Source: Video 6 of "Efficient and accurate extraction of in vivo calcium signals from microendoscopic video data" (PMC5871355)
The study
The authors present CNMF-E, a constrained matrix factorization method that models a one-photon microendoscope recording as neuronal signals, a time-varying background and noise. They test it on simulated data and on recordings from several mouse brain areas.

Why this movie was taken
It is the dorsal striatum example. Neurons express the calcium indicator GCaMP6f (AAV1, synapsin promoter) and were imaged through a 1 mm GRIN lens with a miniature microscope while the mouse moved freely in an open field. Images were acquired at 30 frames per second and downsampled to 10 Hz. Six panels show the same field. Top: raw fluorescence; raw minus estimated background; residual after also subtracting the denoised neural signals. Bottom: estimated background; denoised neural signals; demixed neural signals in pseudocolours. Panels marked "X 8" are labelled as scaled 8-fold. Blue-to-yellow colours are display intensity. The printed clock runs from 0.10 to 299.30 s. No scale bar.

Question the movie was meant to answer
How does the method divide this recording into background, neural signals and residual over time, and what does each panel contain?

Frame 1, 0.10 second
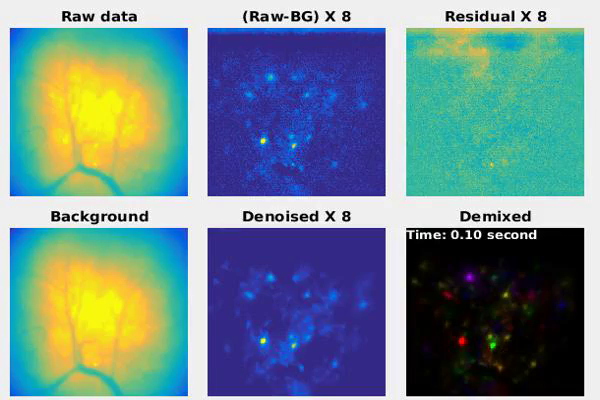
The tissue is dorsal striatum in a freely moving mouse, where most neurons are spiny projection neurons that stay quiet for long stretches and fire in brief bouts as the animal acts. Spiking opens voltage-gated calcium channels, and GCaMP6f reports the calcium entry as a fast rise and slower decay. The synapsin promoter restricts expression to neurons but does not separate direct- from indirect-pathway cells. One-photon light also excites neuropil and out-of-focus cells, so the experiment asks whether each neuron's small transient can be pulled from that shared glow.

At this moment activity is sparse. Two neurons above the large forked vessel carry the strongest calcium signals, with perhaps a dozen weaker cells around them; one frame cannot say whether they are rising or decaying. Raw and background panels look almost identical, including the vessels, which are dark probably because haemoglobin absorbs light and blood carries no indicator. Most fluorescence is therefore assigned to background, and the cells emerge only after subtraction and eightfold scaling. The denoised panel keeps the same cells without the grain, and the demixed panel gives them separate identities. The residual is mostly flat. A small spot near the vessel fork remains unexplained, whereas the patch along one edge lines up with a featureless strip in raw minus background, so it is probably an edge artefact rather than missed neuronal signal.

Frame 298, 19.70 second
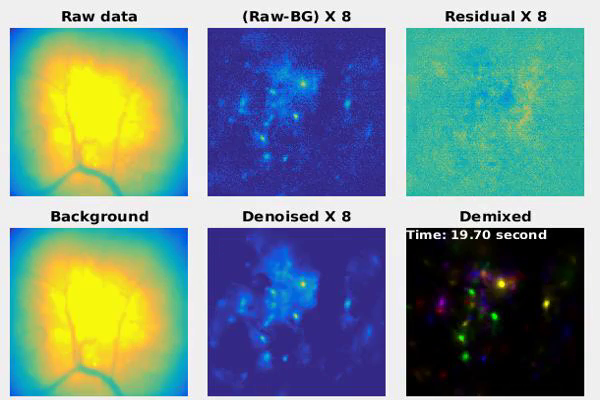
Different striatal neurons take turns being active, and then cell activity and the bulk glow rise together. The two cells that dominated at the start had faded by 3.3 s. Other small sets carried the signal at 6.5, 13.3 and 16.5 s, with a quieter spell near 9.7 s. This turnover fits brief spiking bouts whose calcium clears within seconds, as expected for spiny projection neurons.

By 19.7 s several neurons are active together between and beside the two long vessels. The background brightens over the whole field, even over the dark vessels, so much of the added light must be scattered or out of focus. Shared input probably drives both resolved cells and this pool of neuropil and deeper somata; movement is a plausible trigger, but behaviour is not shown. In recordings restricted to cholinergic interneurons, neuropil signals were likewise nearly synchronous across the field (PMC6338468).

The demixed panel resolves separate cells within the central region, but the denoised haze around them may be shared fluorescence absorbed into neuronal components. The residual dips over the region and rises beside it, so the split is imperfect here.

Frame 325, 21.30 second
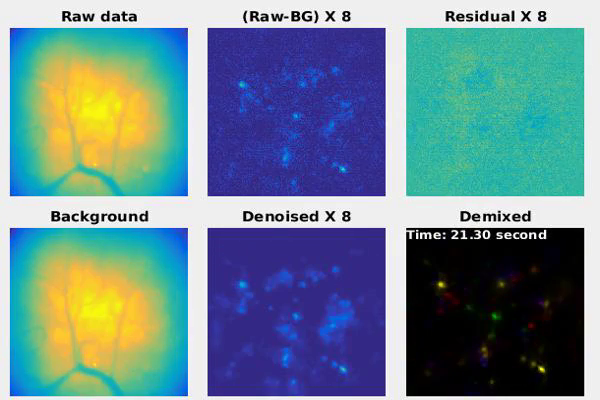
The coordinated bout first recruits neurons beyond its central focus, then subsides. By 20.1 s, separate cells are active on both sides of the long vessels and near the forked vessel, while the background stays high. By 20.9 s the background has fallen sharply, and by 21.3 s most remaining transients are weak. This suggests that the shared drive ended and calcium was pumped out or buffered. A neuron beside the left vessel and one right of the fork are brighter at 20.9 s than at 20.1 s, then dim, so some cells fire late, as the bulk signal wanes. One central neuron stays lit throughout, probably from repeated spiking.

The central haze leaves the denoised panel within 0.4 s while the background remains bright, supporting the earlier suspicion that it was shared fluorescence assigned to neurons. At 21.3 s, new denoised haze matches residual dips in two places, near the right vessel and in the upper centre, so the model probably over-assigns signal there.

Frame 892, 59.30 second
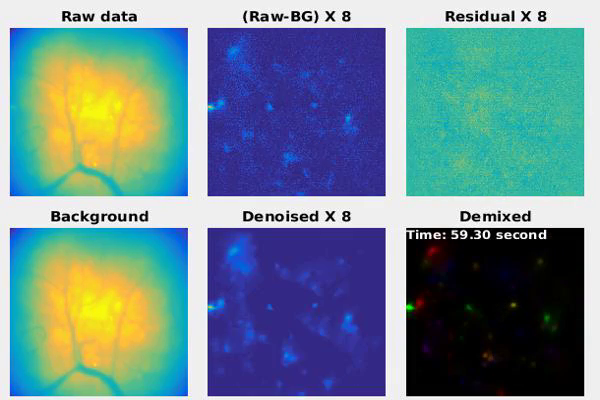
Striatal activity rebounds almost at once and then keeps moving between small, local groups of neurons. By 22.5 s the background has risen again across the field, less than at 20.1 s, and a new arc of upper neurons and a lower group near the right branch of the fork are active, so the drive probably came in two pulses. A tight cluster between the upper parts of the long vessels is strongly active at 27.7 s but largely quiet by 34.1 s. Cells around the right vessel lead at 40.5 s and central and lower cells at 46.9 s. Near 49.7 s many scattered neurons are active together, with only a small rise in background. A short row right of centre leads at 53.3 s, and by 59.3 s few cells are clearly active. Local grouping could reflect shared input, but reports of clustered striatal firing may partly come from shared out-of-focus light (PMC11057506). One neuron at the left edge is bright at both 53.3 and 59.3 s and at many moments between, so it probably fired repeatedly.

The 27.7 s cluster has strong cell signals while the background is modest, so the bulk glow does not simply follow the resolved neurons; neuropil and deeper cells probably contribute.

The broad upper-left patch at 59.3 s appears before denoising but overlaps a shallow residual dip, so it is probably real out-of-focus fluorescence slightly over-assigned. At 53.3 s, positive residual beside the active row suggests some signal was missed.

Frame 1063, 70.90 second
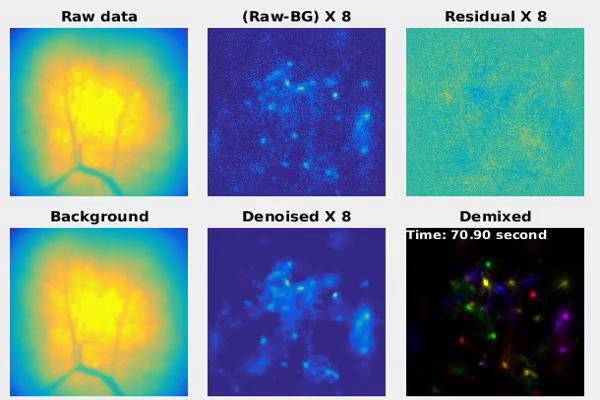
After several seconds of turnover among small sets of neurons, the striatum enters another coordinated bout. Neurons form an active band across the upper centre at 61.3 s, and by 64.9 s few remain bright. One neuron near the left vessel is strong between 62.5 and 64.9 s, dark at 65.7 s and bright again from 66.5 to 67.3 s, so it fired in at least two separate bouts. Such gaps show that calcium clears within about a second here. A pair just above the vessel fork is bright at 67.3 s but has faded by 68.9 s.

By 70.5 s many cells between the long vessels are active and the background has risen across the field; at 70.9 s both remain high, and a group near the right edge has brightened. As at 19.7 s, shared excitatory input probably drives somata and neuropil together; a movement could be the trigger.

The right-edge group and some central haze survive before denoising, so they contain real signal, but both overlap residual dips and are probably partly over-assigned. The lower-left haze at 68.9 and 70.9 s is largely missing before denoising and also matches dips, which again suggests over-assignment to neurons.

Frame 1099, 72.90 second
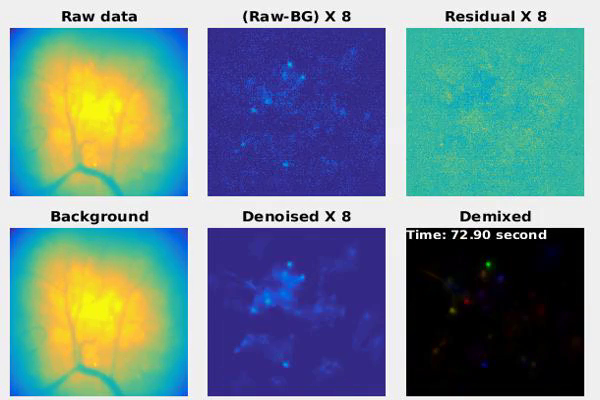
The coordinated bout breaks up quickly, leaving a few striatal neurons active. Background drops sharply by 71.3 s, partly rebounds at 72.1 s and settles lower by 72.9 s, while the right-edge group dims and is nearly gone by 72.1 s. This probably means the main drive was brief, with a weaker second pulse reaching neuropil or deeper cells, and calcium was cleared once spiking fell.

Individual neurons do not all follow that decline. One beside the upper right vessel and another high between the long vessels are brighter at 71.3 s than at 70.9 s. The first fades by 72.1 s, as expected for a brief GCaMP6f transient. The second is still bright then and dims only gradually to 72.9 s, so it probably kept spiking. As after the 19.7 s bout, some cells peak as the bulk signal falls.

At 72.9 s, most of the denoised haze in the upper centre is missing before denoising and matches a residual dip, so it is again probably over-assignment. The small cells within it appear in both panels and are better supported as neurons.

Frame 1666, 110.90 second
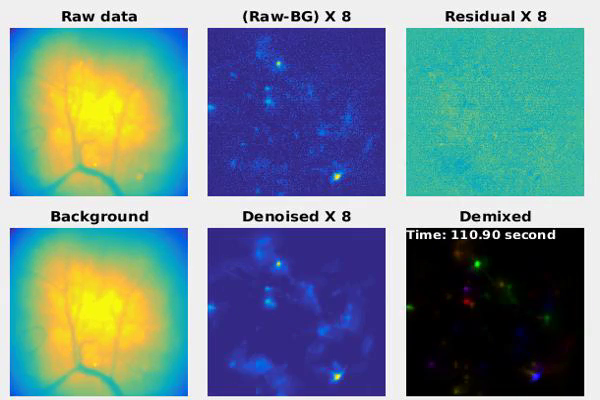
Striatal activity keeps passing between local ensembles, individual neurons return at different times, and one field-wide rise interrupts the sequence. The neuron high between the long vessels that outlasted the last bout is inconspicuous at 79.3 s, then the brightest of a tight cluster there at 85.7 s, so it probably fired anew. Many scattered neurons are active near 90.1 s, neurons around the right vessel lead at 92.1 s and a central group at 98.1 s. The left-edge cell is active at most moments from 88.9 to 104.9 s and still visible at 110.9 s. GCaMP6f decays faster than that, so repeated spiking is likely; it could be a tonically active interneuron, but its type is not shown.

At 107.3 to 108.1 s the background rises about as much as in the 70.5 s bout, with many lower central cells active, then falls within about a second. Shared drive to cells and neuropil is again likely. By 110.9 s few cells are strongly active. One beyond the right branch of the fork is bright enough to see in the raw image, yet is absent from background and leaves little residual, so its transient was captured well. Its adjoining pseudocolours suggest overlapping neurons or one split cell. Lower-left denoised haze still matches a residual dip, suggesting some over-assignment.

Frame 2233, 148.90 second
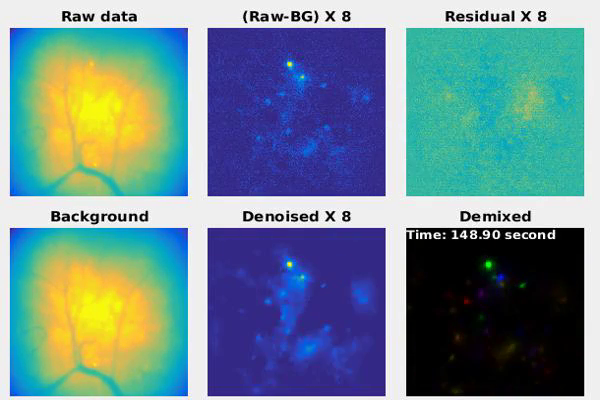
Striatal activity passes between small ensembles and then rises in a strong, brief bulk surge before small groups take over again. A neuron near the upper right vessel leads a chain of active cells at 117.3 s. At 120.1 s the background brightens across the field, more than in the 70.9 s bout though less than at 20.1 s, while one central neuron dominates the resolved cells and others are moderately active. The glow is back to its earlier level by 120.9 s. The rise is much broader than the few bright cells, so neuropil and deeper cells probably supply most of it. Many scattered neurons are moderately active at 123.7 s, and then central and right-hand groups at 130.1 s. A smaller rise follows near 134.5 s, and at 136.1 s a cluster beside the right vessel is accompanied by one strong cell outside the left vessel.

By 148.9 s two neurons high between the long vessels dominate. The brighter lies beside the one active at 110.9 s, now quiet, so even close neighbours can fire at separate times, probably through partly different cortical or thalamic inputs. It is visible in raw but not in background, so its signal was kept as neuronal.

At 136.1 s, positive residual at the left cell suggests its transient was underestimated. At 148.9 s, much of the central haze matches a residual dip, again suggesting over-assignment; the lower central patch partly survives before denoising but also overlaps a dip. The positive patch by the right vessel is uncaptured fluorescence, possibly neuropil.

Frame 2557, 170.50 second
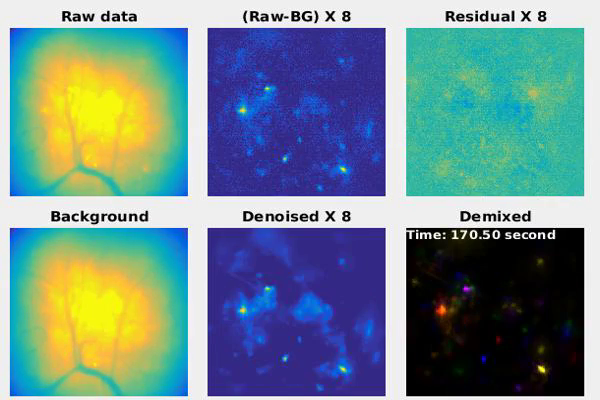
Activity alternates between near-quiet and brief ensembles, some of them wide. The background rises across the field at 150.9 s with cells at the left vessel active, and by 154.1 s few cells remain. Neurons in the centre, outside the left vessel and just above the fork are active at 159.3 s, and few remain strong at 163.3 s. At 165.7 s many scattered neurons fire together with only a modest rise in background, and a cell right of the right vessel outlasts most of them to lead with another above the fork at 166.9 s. The cells above the fork at 159.3, 166.9 and 170.5 s occupy slightly different sites and have different pseudocolours, so they are probably separate neighbours firing in turn.

Background peaks again at 170.1 s and is still high at 170.5 s, when two neurons at the left vessel and one beyond the fork's right branch lead. Neuropil or deeper cells probably share this drive, yet few resolved cells join, so the glow and the number of visible active neurons can part company.

The central and left haze partly survives before denoising but overlaps residual dips, so real signal is probably over-assigned there. The positive residual right of the right vessel recurs at 148.9, 159.3 and 170.5 s, where the neuron fired at 166.9 s. It may therefore include that cell's missed weak signal, not only neuropil as suggested earlier.

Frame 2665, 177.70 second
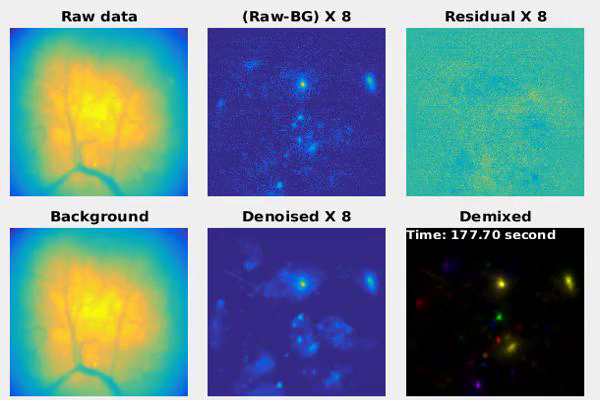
The coordinated rise subsides, and striatal activity returns to small ensembles firing in turn. Of the two neurons at the left vessel, the upper has faded by 171.7 s, while the outer one stays bright and is only faint by 172.9 s; it probably fired longer. Background glow falls too, as expected if shared drive to neuropil and deeper cells waned.

Few cells are strong at 172.9 s. A lower-left neuron leads at 173.7 s, a loose row across the centre at 174.9 s, and lower central cells with one near the right edge at 176.5 s. By 177.7 s, a neuron high between the long vessels dominates. The right-edge cell remains visible but slightly dimmer, which fits calcium clearing after a burst or continued weaker spiking.

The dominant neuron is clear before denoising, but much of its denoised haze is not and overlaps a residual dip. The lower-left haze does the same, so both are probably over-assigned.

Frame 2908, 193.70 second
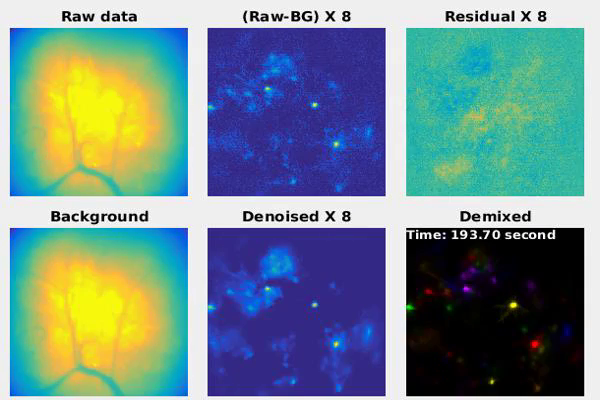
Striatal neurons keep firing in shifting small groups, and two field-wide rises follow within five seconds. A cluster between the long vessels and a cell right of the right vessel lead at 180.1 s, and an upper pair near the left vessel at 182.9 s. Few cells are strong at 188.1 s, but at 188.9 s the background jumps, and a band of cells across the centre and then a neuron beside the right vessel become active. The glow is gone by 190.5 s.

By 193.7 s the background is brighter still across the whole field, while separate neurons near both vessels are active. As at 19.7 and 70.9 s, shared input probably drives resolved cells, neuropil and deeper cells together. The left-edge neuron is active at most moments from 188.9 s onward, too long for one transient, so it probably fired repeatedly. Fine branches radiate from the neuron beside the right vessel in the demixed panel; they are probably dendrites, but each component has a fixed shape there, so that panel cannot show whether their calcium follows the soma.

The upper haze survives before denoising but overlaps a residual dip, so real signal is probably over-assigned there. Positive central and lower-left residual suggests the model also misses some fluorescence during this surge.

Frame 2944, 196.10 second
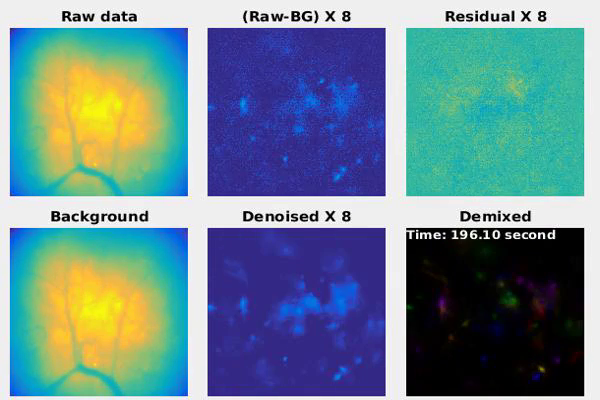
The wide bout subsides over about two seconds, but neurons keep handing activity on as the shared drive wanes. At 194.1 s, background is still high when a tight group left of the upper right vessel joins in, and a second cell lights up just above the one active lower right. All are dimmer by 194.5 s, as background starts to fall. A cell just above the fork and a row beyond its right branch then peak near 195.3 s, with background lower still. These late cells, like those after the 19.7 and 70.9 s bouts, probably receive different inputs from the early ones.

The branched neuron fades over about a second, consistent with calcium clearance after a burst. The left-edge cell dims more slowly, so it probably fired longer.

By 196.1 s signals are weak and diffuse. The haze near the right vessel survives before denoising and is probably real, whereas part of the central haze overlaps a shallow residual dip, suggesting some over-assignment. The positive residual above it suggests missed fluorescence.

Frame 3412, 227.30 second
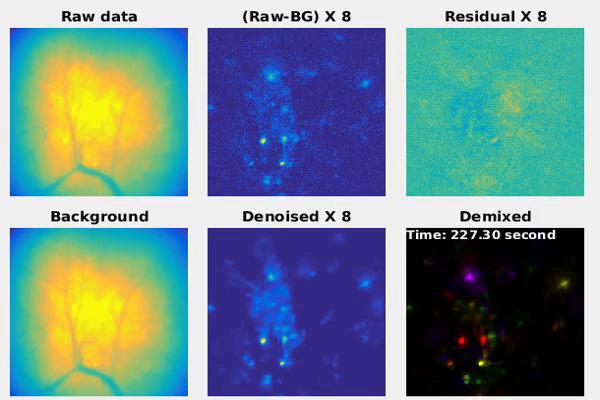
Striatal neurons resume firing in small, shifting ensembles, a bulk rise appears almost without visible cells, and then a wider coordinated bout begins. At 201.7 s one neuron beside the upper right vessel stands out against a nearly quiet field, and it fires again at 203.3 s. At 204.9 s the background jumps across the field while hardly any resolved neuron is bright; by 205.3 s the glow has largely fallen and three upper neurons light up. Neuropil, incoming local axons or deeper cells therefore probably carried that rise, and the upper cells followed it. Upper-central and far-left cells lead at 206.5 s, one neuron between the fork's branches at 211.7 s, a tight cluster between the upper vessels at 216.9 s, and scattered cells at 222.5 s, when the neuron from 201.7 s is bright again. Its branches look the same each time, but a demixed component keeps one fixed shape, so the repeat does not by itself prove that they are its dendrites.

By 227.3 s neurons along the left vessel and above the fork are active, while background rises less than at 204.9 s. As in earlier bouts, shared input probably drives resolved cells, neuropil and deeper cells together.

The haze beside the left vessel partly survives before denoising but overlaps a residual dip, so real signal is probably over-assigned. A small positive spot beside the active cells suggests a partly missed transient, and the wider central patch uncaptured background.

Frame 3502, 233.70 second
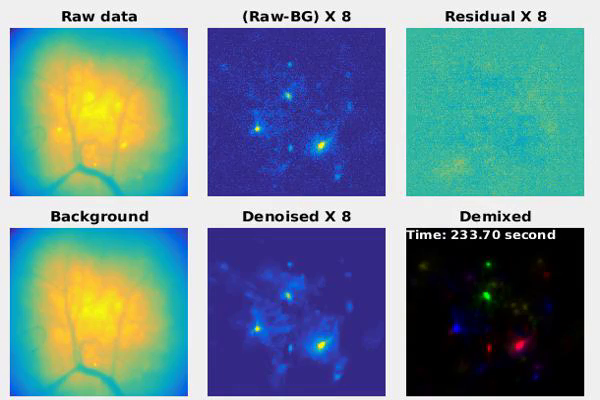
The coordinated bout peaks and then breaks up, and striatal activity returns to small ensembles before three separate neurons fire strongly. At 227.7 s more neurons are active together than at almost any earlier moment, led by a new cell just below the fork, while the background is only moderately raised. By 228.1 s the cells beside the left vessel and above the fork have dimmed, upper-central cells and a cell toward the right edge are prominent, and the cell below the fork is already fading. Most are dim by 229.3 s, as expected if shared drive was brief. The left-vessel neuron is bright again at 230.9 s at the same site, having been dark at 229.3 s, and fades by 231.3 s as background rises once more, so it fired anew.

A neuron high between the vessels leads at 232.5 s but is faint by 233.7 s, consistent with calcium clearance. Three others then dominate: one central, one outside the left vessel and one just right of the right vessel. Their separation suggests distributed input, although independent firing is possible. The outer two stand out in raw but not background, so their signals were kept as neuronal.

The halo around the right-hand neuron survives before denoising but overlaps a residual dip, suggesting partial over-assignment. The lower-left positive residual is uncaptured fluorescence, possibly neuropil.

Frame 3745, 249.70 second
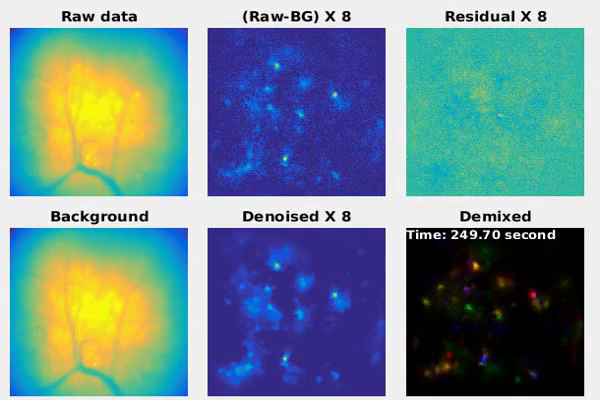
Striatal activity thins to a few neurons at a time, with individual strong bursts, and then rebuilds into a moderate, distributed bout. The three dominant neurons are dim by 236.1 s, consistent with GCaMP6f calcium clearance after spiking. An upper neuron near the left vessel is then strong at 236.9 s, scattered cells including one above the fork's left branch at 237.3 s, and one right of the right vessel at 240.1 s, with weak moments near 238.9 and 241.7 s. The left-edge neuron is visible at 236.1 and 241.7 s but weak or absent between, so it probably fired in separate bouts.

At 244.1 s a central neuron and one high between the vessels lead. The latter is still active at 246.9 s, when a close neighbour outshines it; by 249.7 s the neighbour's site holds only a weak, diffuse signal. Cells near the upper left vessel, right of the right vessel and just above the fork now lead. Background has pulsed several times since 243.3 s, each pulse lasting about a second, and is high again. Shared input probably contributes, arriving in repeated short bursts rather than one slow rise.

The lower-left haze survives before denoising but overlaps a residual dip, so it is probably real signal partly over-assigned. A small positive residual at a central active cell suggests part of its transient was missed.

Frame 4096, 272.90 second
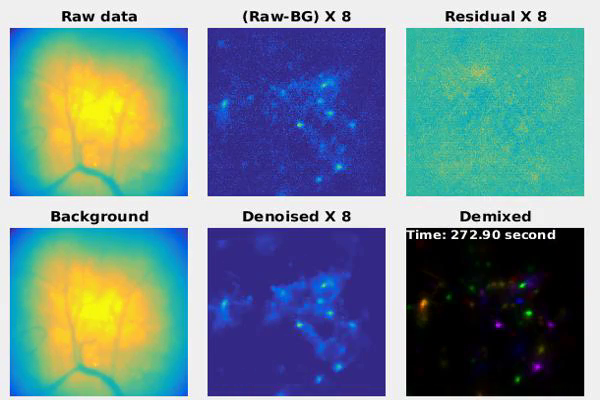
The distributed bout wanes, striatal neurons fire in small shifting ensembles with one more bulk pulse among them, and then a right-sided group forms. By 253.3 s most cells active at 249.7 s are dim and background has fallen, so that bout had ended. One central neuron leads then, and an upper-central group and one cell toward the right edge at 257.7 s. At 259.3 s the background jumps across the field while few resolved cells are bright, and the rise is gone by 260.1 s; as at 204.9 s, neuropil or deeper cells probably carried it. A single neuron beside the left vessel leads at 261.3 s. At 264.9 s a lower-left neuron fires strongly enough to show in raw, but little signal remains there by 268.9 s, as expected once spiking stops and calcium clears.

By 272.9 s, cells around and right of the right vessel are active together while background rises, so shared input is likely. A left-edge neuron is active too, with a fine process, possibly a dendrite.

At 264.9 s, positive residual beside the lower-left neuron suggests missed fluorescence, possibly its neuropil. At 272.9 s, central haze partly survives before denoising but overlaps a residual dip, so some is probably over-assigned; the positive patch above it is uncaptured fluorescence.

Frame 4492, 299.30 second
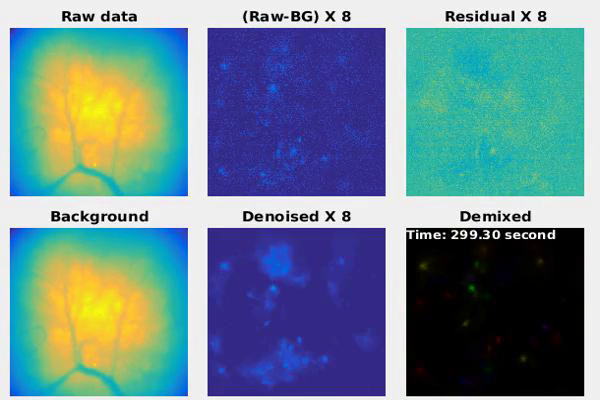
The right-sided ensemble strengthens and dissolves, two more bulk pulses follow, and striatal activity falls to near-quiet at the end. At 273.7 s the background peaks with two strong neurons beside the right vessel; by 277.3 s that group has faded and background is lower, consistent with less shared drive and calcium clearance. A neuron beside the left vessel leads at 281.7 s, a central one at 286.5 s, and one high between the vessels at 290.5 s, when a short chain near the left vessel is also active. Background then rises across the field at 291.3 s and again at 296.5 s, each time with scattered cells active and each fading within about a second. Neurons on both sides of the right vessel lead between these pulses, at 294.9 s. By 298.1 s almost nothing is active. At 299.3 s one cell beside the left vessel is weakly visible; it lies slightly off the 281.7 s neuron, at a site active in between, so it is probably a close neighbour.

The final upper and lower denoised haze is fainter before denoising and overlaps residual dips, so some is probably over-assigned. A small positive spot above the fork's right branch may be missed signal. Background still holds the broad glow and vessels; the neuronal panels hold the brief, local transients.

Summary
Most striatal neurons are spiny projection neurons, usually quiet until convergent cortical and thalamic input drives spikes. GCaMP6f reports the resulting calcium entry and slower clearance. Small ensembles took turns over five minutes, with about seven resolved cells clearly active at a typical moment and most transients halving within about a second. Brief rises of the bulk glow recurred throughout, about thirty in all. The largest peaked near 20.1, 120.1, 194.1 and 204.9 s, with others near 108.1, 170.1, 188.9, 259.3 and 296.5 s; most subsided within one to two seconds. They covered the whole field, vessels included, without tissue shift, so scattered and out-of-focus light from neuropil and deeper cells probably dominates them. Resolved activity followed them only loosely: many cells joined at 19.7 s, few at 204.9 and 259.3 s, and busy moments at 49.7 and 165.7 s had only modest glow. Shared input may drive both; movement may have triggered it, but behaviour is not shown. Some cells fired repeatedly for many seconds. By 299.3 s activity was near-quiet; the resting glow was slightly dimmer than at the start, possibly from bleaching.

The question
Largely answered by description. Background takes most of the fluorescence: the broad, fluctuating glow and the vessels. Raw minus background reveals local transients with noise; denoised keeps them without grain, and demixed assigns them separate, fixed footprints. At 110.9 s, the cell beyond the fork's right branch shows this cleanly. The residual is mostly flat noise but keeps structure: positive patches at 193.7 and 227.3 s suggest missed fluorescence, while dips lie under the denoised haze in every image sampled (median spatial correlation about -0.5), suggesting systematic over-assignment to neurons. The same comparison shows no such dips in the paper's simulated or prefrontal recordings, so dense striatal neuropil may be the cause. Because residual is calculated from the other panels, it is not independent evidence. Without ground truth, the movie cannot prove that every component is one neuron.

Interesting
1. Two well-separated neurons, one near the upper left vessel and one above the fork's left branch, fire together far more than chance. They are both active in 30 sampled images, against about 7 (at most 15) when one trace is shifted in time, including 0.10, 70.5, 108.1 and 227.3 s. This could mean a recurring ensemble or shared input across distance. Moderate to high confidence in the coactivity, low in its cause. Test with tracked behaviour and pathway labelling.

2. Bulk pulses can occur almost without resolved cells, as at 204.9 s, and some neurons peak as the glow falls, after 20.1, 70.9 and 194.1 s. The late cells are individual cases: over 33 pulses the number of active cells shows no consistent lag. In cholinergic-interneuron recordings, field-wide neuropil signals begin before somatic ones (PMC6338468), so interneuron processes could contribute here. High confidence in the dissociation, low in the source. Test with cell-type-restricted indicators and simultaneous video.

3. A compact spot just above the fork stays bright in raw and background throughout the movie and shows no clear transients. It is more likely an indicator-overloaded cell or autofluorescent debris than a tonically active neuron. Confident it persists, unsure of its identity. Test with calcium-independent excitation, then histology for nuclear GCaMP and cholinergic markers.

